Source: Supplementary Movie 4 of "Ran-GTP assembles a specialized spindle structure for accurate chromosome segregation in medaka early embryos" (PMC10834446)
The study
The authors film living embryos of medaka fish (Oryzias latipes) to see how the mitotic spindle forms and chromosomes are separated in the large cells of the early embryo, and test what the Ran-GTP pathway does in this. Ran-GTP is made at chromosomes by the chromatin-bound protein RCC1.

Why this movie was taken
It belongs to the test of a dominant-negative Ran, Ol-RanT27N, which binds RCC1 and inhibits its activity. mRNA for the mCherry-tagged mutant was injected at the one-cell stage. Green is EGFP-α-tubulin (microtubules); magenta is mCh-Ol-RanT27N, which the authors also use to see chromosomes. A single panel shows one embryo, with the blastodisc (the part that divides) facing the objective. Each frame is a maximum projection of a spinning-disc confocal stack (11–13 planes, 5 µm apart), at 24–25 °C. The printed clock runs from 1 to 238 min over 80 frames, about 3 min apart. Scale bar 100 µm. No control embryo is shown.

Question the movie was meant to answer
How do microtubules, chromosomes and cell divisions behave in an early embryo expressing this Ran mutant?

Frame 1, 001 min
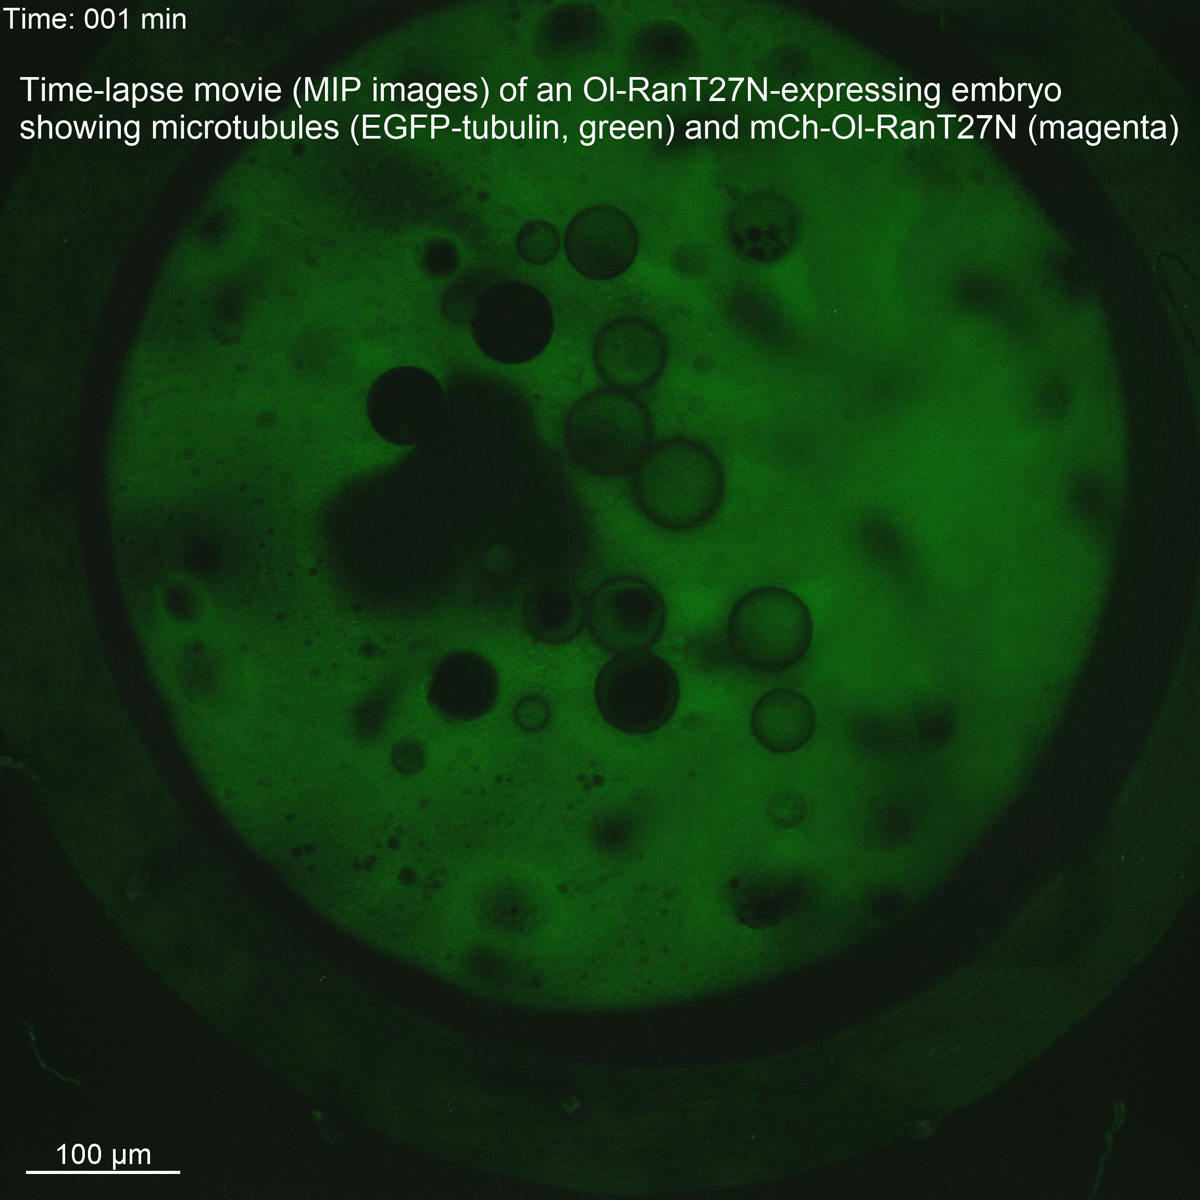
The medaka egg is a huge cell in which a cap of cytoplasm, the blastodisc, divides on top of undivided yolk, drawing on maternal tubulin and other stored proteins. In a normal early embryo, each rapid cycle builds a bipolar spindle, separates the chromosomes and then cleaves the cytoplasm. RCC1 on chromatin loads Ran with GTP, and in other systems Ran-GTP releases spindle assembly factors from importins near chromosomes; it also drives nuclear import and nuclear envelope assembly. RanT27N should tie up RCC1, so the experiment asks whether spindles in such large cells need this chromosomal signal, or whether centrosomal microtubules can manage without it.

At this moment the embryo appears to be an uncleaved single cell, with no furrow crossing the cytoplasm. EGFP-α-tubulin is present but diffuse, as expected if most of it is soluble or in microtubules too fine to resolve here; no aster or spindle stands out. The round, tubulin-excluding bodies, tens of micrometres wide, are probably oil droplets that have not yet been cleared from the blastodisc region. No mCh-RanT27N signal is evident, probably because the injected mRNA has yet to yield enough mature fluorescent protein, so inhibition of RCC1 may still be weak, and chromosomes cannot yet be followed.

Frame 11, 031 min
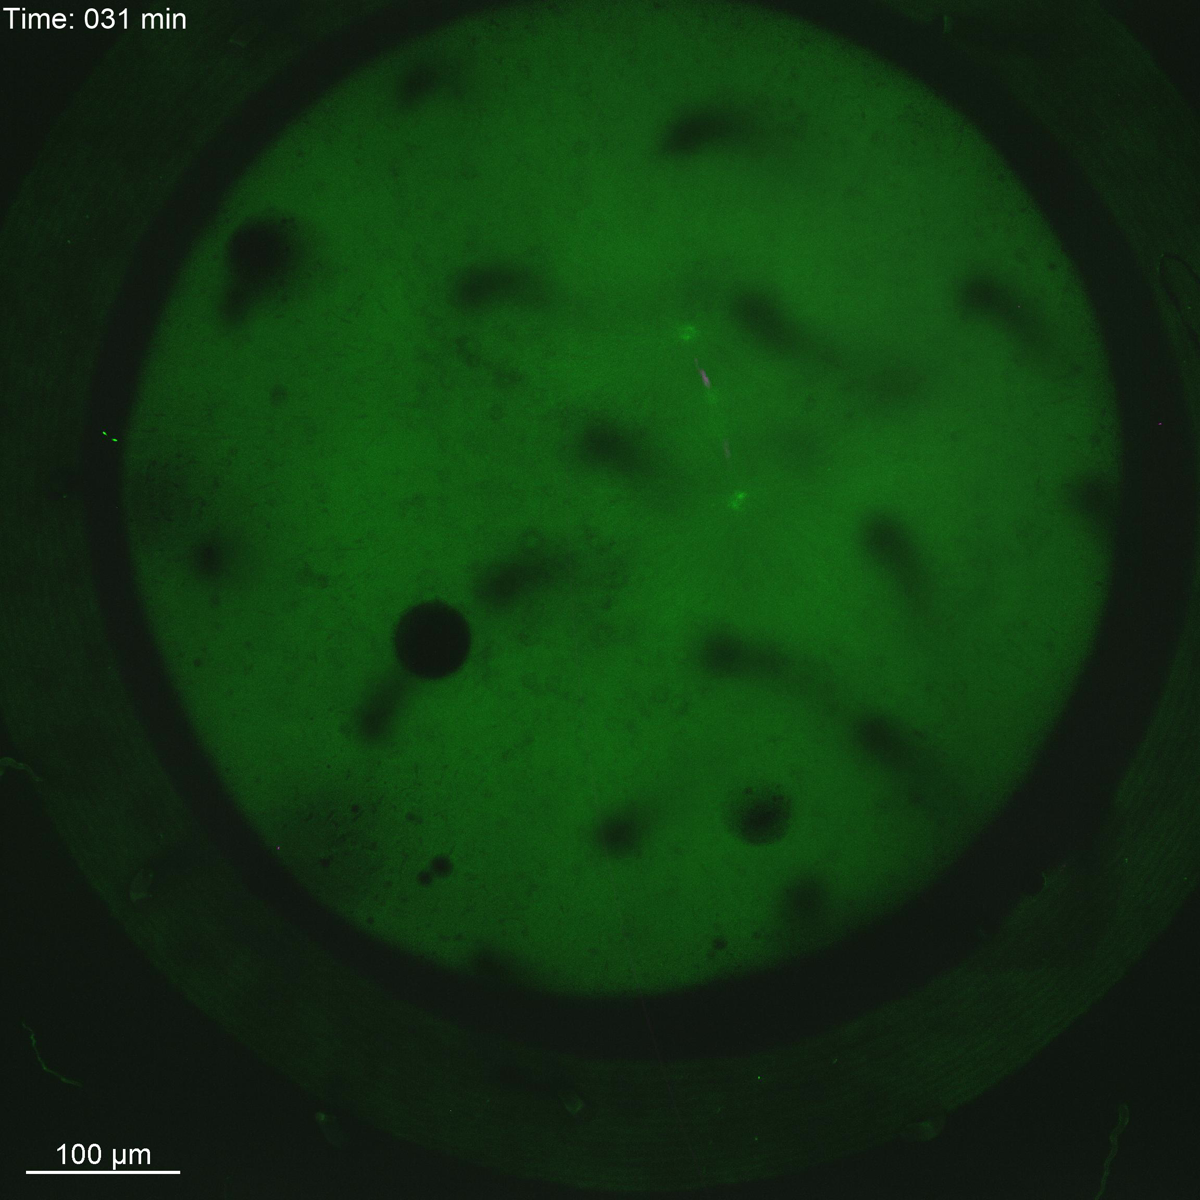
The embryo is going through what is probably its first mitosis, and at this stage its microtubules organise into two poles despite the Ran mutant. By 16 min two compact EGFP-tubulin foci, about 40 µm apart, mark what are presumably separated centrosomes. At 25 min they are about 75 µm apart, with a narrow tubulin-rich body between them, probably the spindle.

By 31 min the poles are about 115 µm apart, and two mCh-RanT27N patches lie on the axis joining them, about 50 µm from each other. The mutant is probably now bound to chromatin, so these are likely sister chromosome sets in anaphase, with the spindle elongating as well. Both patches are drawn out along the axis, and one is fainter, perhaps from depth or tilt; whether segregation is complete is unclear. No furrow has formed.

Because the mutant signal is only just detectable, this division may largely precede effective RCC1 inhibition. Most large droplets have left the blastodisc, supporting their identification as oil.

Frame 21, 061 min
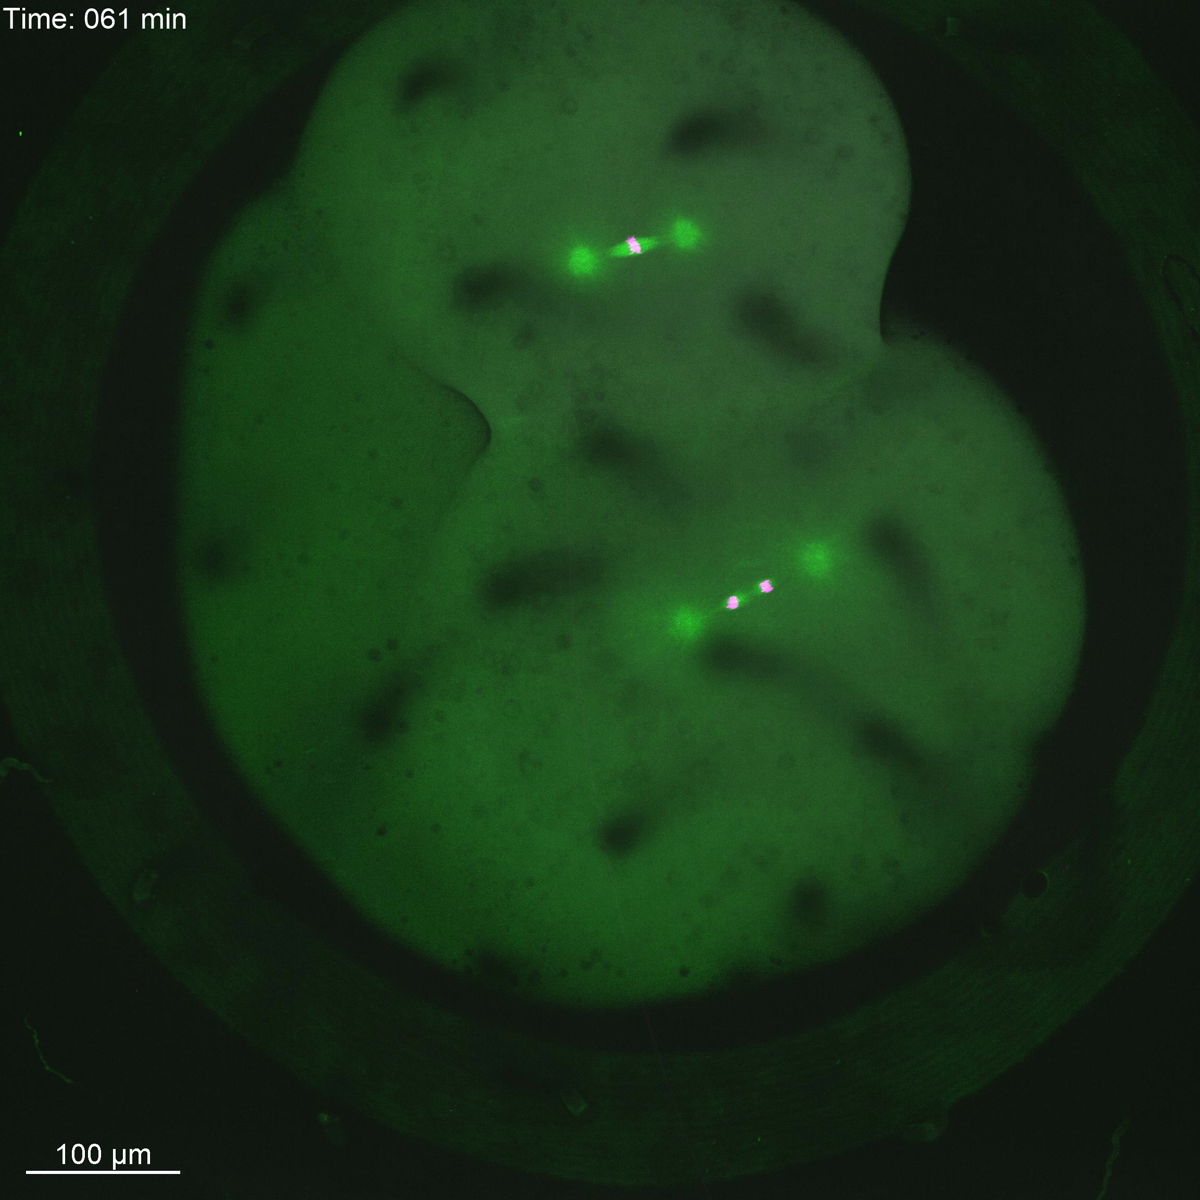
The embryo completes its first nuclear division, cleaves, and enters a second mitosis about 30 min after the first. By 37 min each mCh-RanT27N-filled chromosome set is a round nucleus, so nuclei probably reform and retain import competence. Paired tubulin foci, presumably duplicated centrosomes, settle on opposite sides of each nucleus, roughly perpendicular to the first spindle axis.

Tubulin gathers midway between the nuclei from 40-43 min and a furrow separates two blastomeres there by 46 min. As the cells enter mitosis they press together: the contact narrows to a faint tubulin-lined seam at 58 min, and by 61 min clefts and a trace of tubulin mark its two ends. The furrow has therefore probably held; in the study's embryo carrying RCC1-mCherry instead (Supplementary Movie 1), dividing blastomeres also flatten together and round apart again between mitoses.

Mutant signal is now clear on chromosomes but still low in the cytoplasm, and bipolar spindles with enlarging asters form. At 55-58 min tubulin fills the space from poles to chromosomes about as brightly as the poles themselves, so chromosomal and spindle microtubules still look intact. The lower nucleus, condensed first, is in early anaphase, its sets about 23 µm apart; its sister remains near metaphase. Inhibition of RCC1 may thus not yet be deep enough to alter the spindle.

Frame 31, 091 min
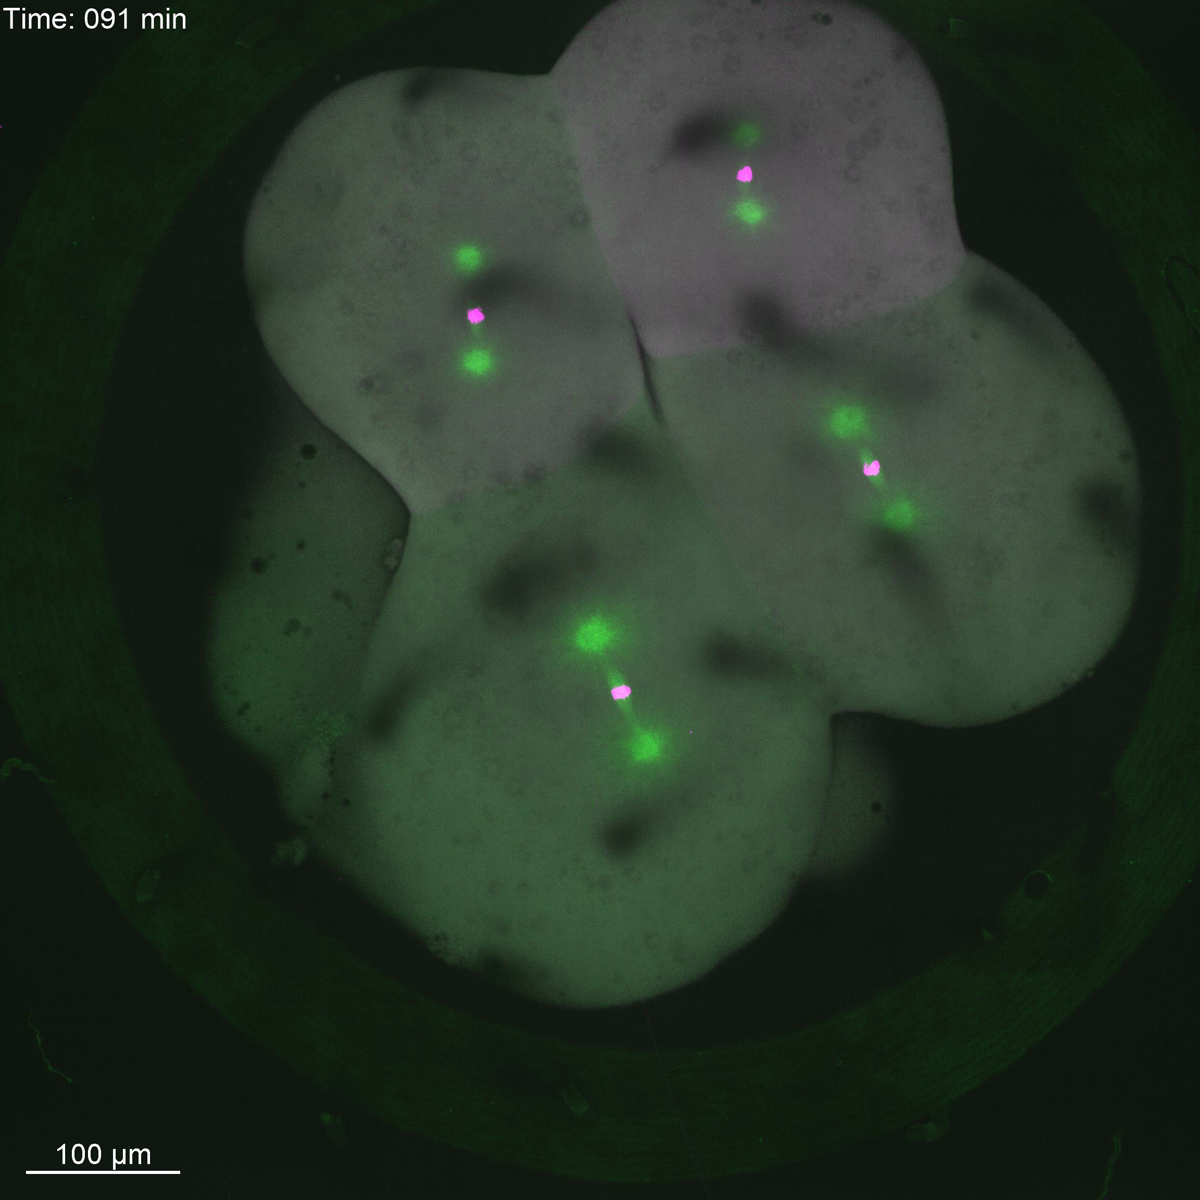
The embryo completes its second division and enters a third mitosis about 30 min after the last, so cycling, centrosome duplication and bipolar assembly continue as RanT27N accumulates. Both nuclei segregate two chromosome sets, about 110 µm apart in the lower pair by 67 min. New furrows yield four mononucleate blastomeres by 76 min, which round apart and then tighten their contacts again as they re-enter mitosis.

The nuclei reform, then elongate between two tubulin foci by 82-85 min, probably pulled by microtubule motors, as nuclei also do in the RCC1-mCherry embryo. The chromosomes have now compacted midway between large asters, roughly perpendicular to the previous axis and not yet separated. The first spindle change appears here: tubulin beside the chromosomes is only about 10-20% as bright as the poles in the two upper blastomeres and 35-60% in the two lower ones, whereas it nearly matched the poles in the last mitosis and is about 60-100% in the RCC1-mCherry embryo at this division. That fits centrosome-driven assembly with weakened chromosomal nucleation, although depth could exaggerate it in some cells. The blastomere richest in mutant has the shortest pole spacing (about 50 µm versus 80 µm in the lowest); dose, timing or tilt may contribute.

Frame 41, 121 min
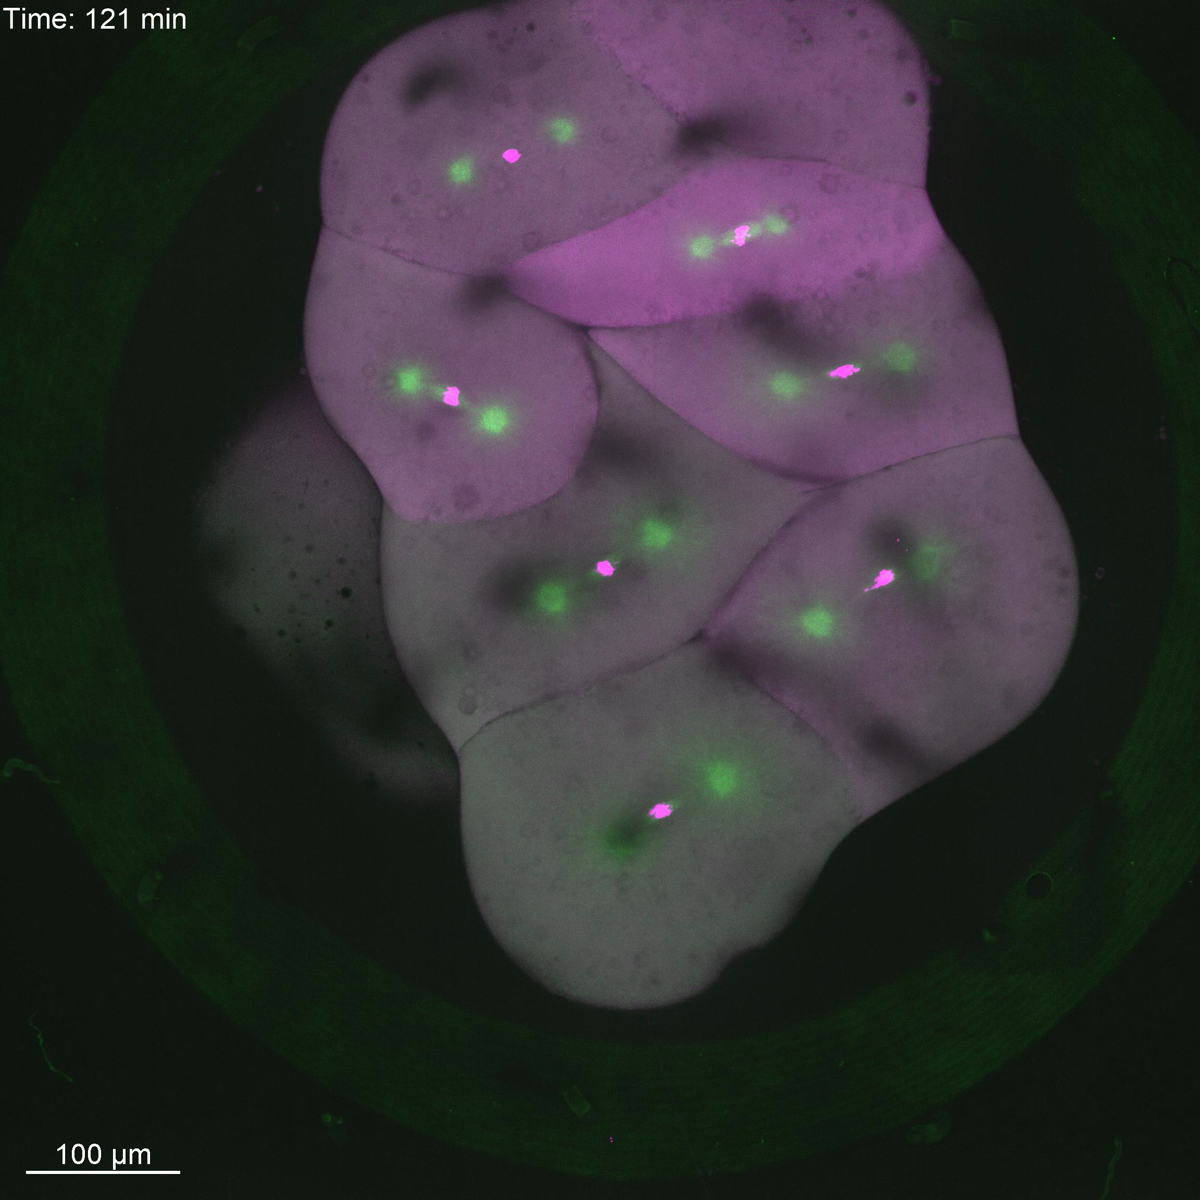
The embryo completes its third division and enters a fourth mitosis, again about 30 min after the last, but segregation is no longer clean. At 94-97 min chromosomes are in anaphase; a small piece is left between the sets in one blastomere, and in its neighbour, the one richest in RanT27N, chromatin is drawn into a ragged thread along the spindle axis. By 100 min that cell has cleaved with most of its visible chromatin on one side and beads strung across the new furrow, although the sister's share may have left the field. Trailing arms alone are an unlikely explanation, because in the study's RCC1-mCherry embryo the sets at this division are compact with nothing between them. Poor kinetochore-microtubule attachment would fit. Cleavage nevertheless yields eight blastomeres by 106 min.

The reformed nuclei then stretch between paired tubulin foci. By 121 min seven mitotic figures are visible; the eighth cell, cut by the field edge, shows none. Large asters flank compact chromosomes, with tubulin between them under 40% of pole brightness in six of seven cells, against more than 60% in the RCC1-mCherry embryo, strengthening the idea that centrosomes supply poles while chromosomal microtubule assembly is weak. In two cells chromatin is ragged or trails poleward, from early anaphase or misalignment. A daughter of the mutant-rich cell again has the closest poles (about 50 µm versus 60-90), but more tubulin between them, so dose alone does not explain the sparse microtubules.

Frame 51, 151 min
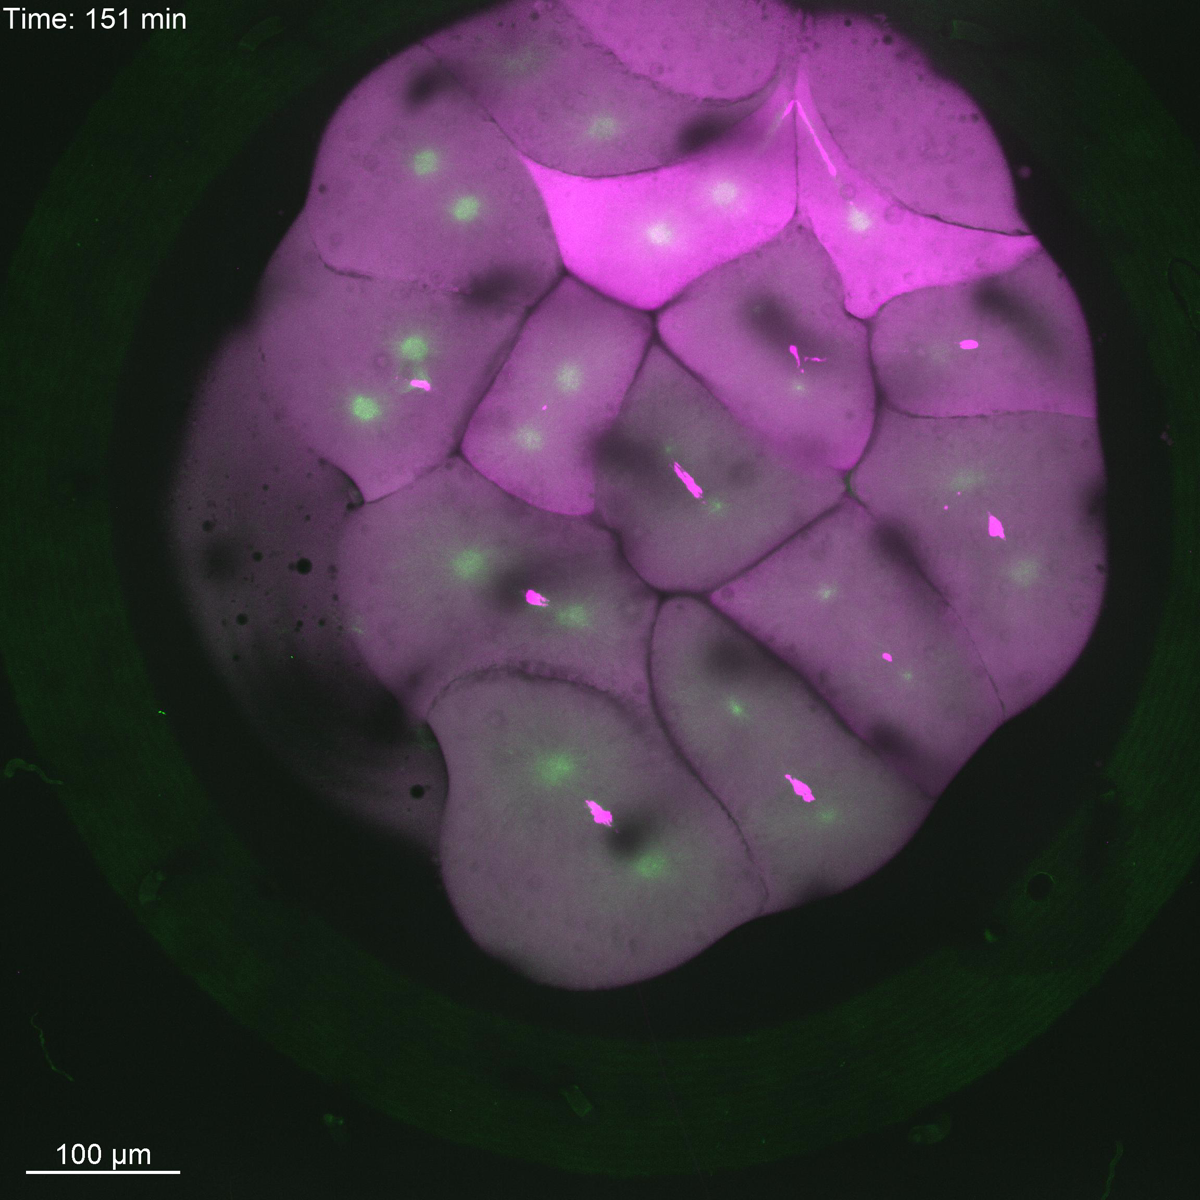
Chromosome segregation now fails in many cells, while cleavage, centrosome duplication and the cycle continue; asters peak at 148 min, about 27 min after the last set, close to the pace of the RCC1-mCherry embryo. By 127-130 min sister chromosome sets trail beaded or continuous chromatin bridges along the spindle axes, often across the new furrows, and fragments are left midway. Furrows still yield about sixteen blastomeres. In the most mutant-rich pair almost all visible chromatin stays in one strand: it runs from near the asters of one daughter, through the contact, to those of the other, with a tubulin-rich focus, probably a midbody, at the contact by 133-136 min. The strand is still there at 148-151 min, when both cells have rebuilt large asters without a compact chromosome mass between them.

Inheritance is unequal: one daughter has two asters with only a speck of chromatin, while its sister's chromatin lies off the axis between its poles at 151 min, as other cells begin to stretch their chromatin in a new anaphase.

Poor kinetochore attachment could cause this, but bridges also suggest entangled or under-replicated DNA, perhaps because impaired import limits replication. Between divisions chromatin is often small and irregular, consistent with poor nuclear assembly. Cleavage-stage zebrafish embryos do not delay mitosis when spindles are disrupted [PMC4351100, PMC7290841]; a similar lack of checkpoint in medaka would explain why cycling continues.

